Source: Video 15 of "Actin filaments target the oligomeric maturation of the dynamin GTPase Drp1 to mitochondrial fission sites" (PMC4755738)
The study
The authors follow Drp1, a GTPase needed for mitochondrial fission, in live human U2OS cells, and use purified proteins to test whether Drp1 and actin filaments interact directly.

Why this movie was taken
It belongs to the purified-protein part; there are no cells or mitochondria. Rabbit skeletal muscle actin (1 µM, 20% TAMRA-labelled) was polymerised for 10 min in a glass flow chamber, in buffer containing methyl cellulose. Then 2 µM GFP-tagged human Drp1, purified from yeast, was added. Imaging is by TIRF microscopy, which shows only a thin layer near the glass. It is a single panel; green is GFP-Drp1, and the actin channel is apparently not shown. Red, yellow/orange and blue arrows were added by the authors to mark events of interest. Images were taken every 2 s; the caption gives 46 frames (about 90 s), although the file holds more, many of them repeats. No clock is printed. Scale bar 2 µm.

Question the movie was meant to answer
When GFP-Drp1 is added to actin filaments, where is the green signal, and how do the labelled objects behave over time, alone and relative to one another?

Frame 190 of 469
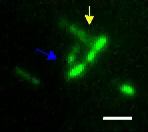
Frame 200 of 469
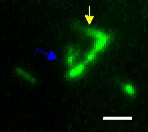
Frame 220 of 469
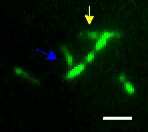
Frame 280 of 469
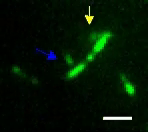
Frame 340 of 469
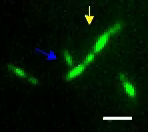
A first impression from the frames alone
Capture in two steps: a long-lived crossing contact, then a scissor-like closure into alignment within one image interval. The frames show the upper filament touching the far segment at a steep angle around frame 180-190. It shifts to the tip, lies across it with an arm on each side until about 331, and is nearly collinear with the assembly by 340. The side arm vanishes and an extension beyond the tip appears in the same 2 s step, as expected if one rigid filament rotates about its crossing point. It then stays aligned to the end, about 24 s. Inference: a few GFP-Drp1 links first make a mobile crossing joint, and many more form once the geometry is nearly parallel. The slow wait and fast closure suggest a barrier, which simple depletion by methyl cellulose would not obviously create. Actin is not shown, so the overlap is inferred.

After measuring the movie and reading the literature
Crossed Drp1-coated filament swings into line with another
In one event, a Drp1-coated actin filament stays crossed over the tip of another for about 30 seconds and then appears to swing into line with it in 2 to 4 seconds, an event the authors already mark in Figure 8F as filament bundling.

The tests that would show what holds and closes this crossing cannot be run: the movie has no actin channel, no Drp1-free control exists and images are 2 s apart. What follows is one event.

That event is real. The file repeats each image about ten times, leaving 47 distinct images. At 36 s a coated filament touches the far segment of the central assembly; by 40-44 s it lies across its tip. A line through its two arms stays within -2 to 8° in 13 of 13 images, over a segment at 53-63°. At 68 s the side arm is gone and an extension has appeared beyond the tip. That signal rises by 8,937 units, against an RMS of 1,454 for the other 15 steps. The extension lies at 38° at 68 s and matches the assembly only at 70 s, so closure takes two intervals, not one.

Some measurements do not help. Total green at the junction changes by 1%, but ordinary steps vary by 6.4%, and one filament replacing another would also conserve it. The far segment does not brighten beyond noise and is partly saturated. A pure pivot, a swing with sliding, and less likely a replacement, remain open. I favour a swing because the exchange shares a place, an interval and an intermediate angle.

The proposed barrier is weaker. All 3 arrowed events end aligned within one or two intervals, but their waits are about 2, 32 and 58 s, and the long two-armed crossing is 1 of 3. One near-contact at frame 110 shows no capture. One filament that touches nothing visible holds its angle to 2.6° over 35 images, so stillness does not report a Drp1 joint; earlier it turned by tens of degrees between images, so a quick swing needs no special drive. In Video 14, with actin shown, a pair zips gradually over 7-8 s. Video 13 has no lasting crossing in 24 frames viewed.

Methyl cellulose remains a rival: the buffer holds 0.5%, and actin alone bundles at 0.2% and above, though at higher actin.

The authors already show this. Figure 8F marks it in orange, crossed at 66 s and aligned at 68 s, and the text says filaments can be end-bound before bundling. Figure 8-figure supplement 1 adds nothing on it. For fascin, angled encounter then alignment is described in the same methyl cellulose buffer. I commit to ordinary two-filament bundling, 80% likely. A two-colour movie with a Drp1-free control would decide whether Drp1 sets the wait.

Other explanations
1. Methyl cellulose crowding drives the alignment and Drp1 only decorates: about 25%, not exclusive. For: buffer has 0.5%; actin bundles without a bundler at 0.2% and above (at 9.5 µM actin). Against: actin here is 1 µM. No Drp1-free movie, so unresolved.
2. The wait comes from surface sticking or an unlabelled neighbour: about 40% as a contributor. For: the one untouched filament is as still. Against: the contact slid from mid-segment to tip at 36-44 s.
3. The crossing filament left and another arrived: about 10%. For: actin not shown; far segment gain is within noise. Against: same-interval exchange, shared contact point, intermediate angle. Total green does not help.
4. Sliding outwards as well as rotating: about 40%. For: extension signal is three times the earlier right arm and the far segment gains little. Against: saturation and tilt out of the TIRF layer could give the same.
5. Repeats, splice or focus: under 3%. Repeats are regular and sharpness is flat at 330-350.

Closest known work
Nearest: PMC4755738 (source, opened) plots this very event as bundling; it does not measure angle or wait.
PMC9479110 (opened; fascin, TIRF, same 0.5% methyl cellulose): filaments meet at an angle, align and zipper; angles measured (mean 14.4° for short filaments, wider for long); a delay before bundling at population level. Differs: another bundler, and no single long-lived crossing in the passages read.
PMC12402178 (opened; anillin): crossing microtubules zipper when the crosslinker is added. Differs: microtubules, immobilised.
PMC2443286 (opened): methyl cellulose alone bundles actin at 0.2% and above. No Drp1.
PMC5404920 (opened): fimbrin bundling in TIRF; no closure from a crossing in the passages read.
PMC4386032 and PMC9127447 (abstracts only): Vps1 and dynamin 2 bundle actin.
Left as new: only the angle and timing of one event.

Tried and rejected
Conserved total green as proof of one filament: rejected, since ordinary steps vary by 6.4% and replacement would also conserve it. Far-segment brightening as proof of overlap: within noise and saturated. Moment-based arm angles mixed in light from the assembly and were replaced by a ridge line through both arms. Stillness as a sign of a joint: rejected, as one untouched filament is equally still; its early angle steps come from a rough segmentation. Searches for villin 'catch and zipper' work recalled from memory did not return it, so it is not cited. Later Drp1-actin papers were not found.

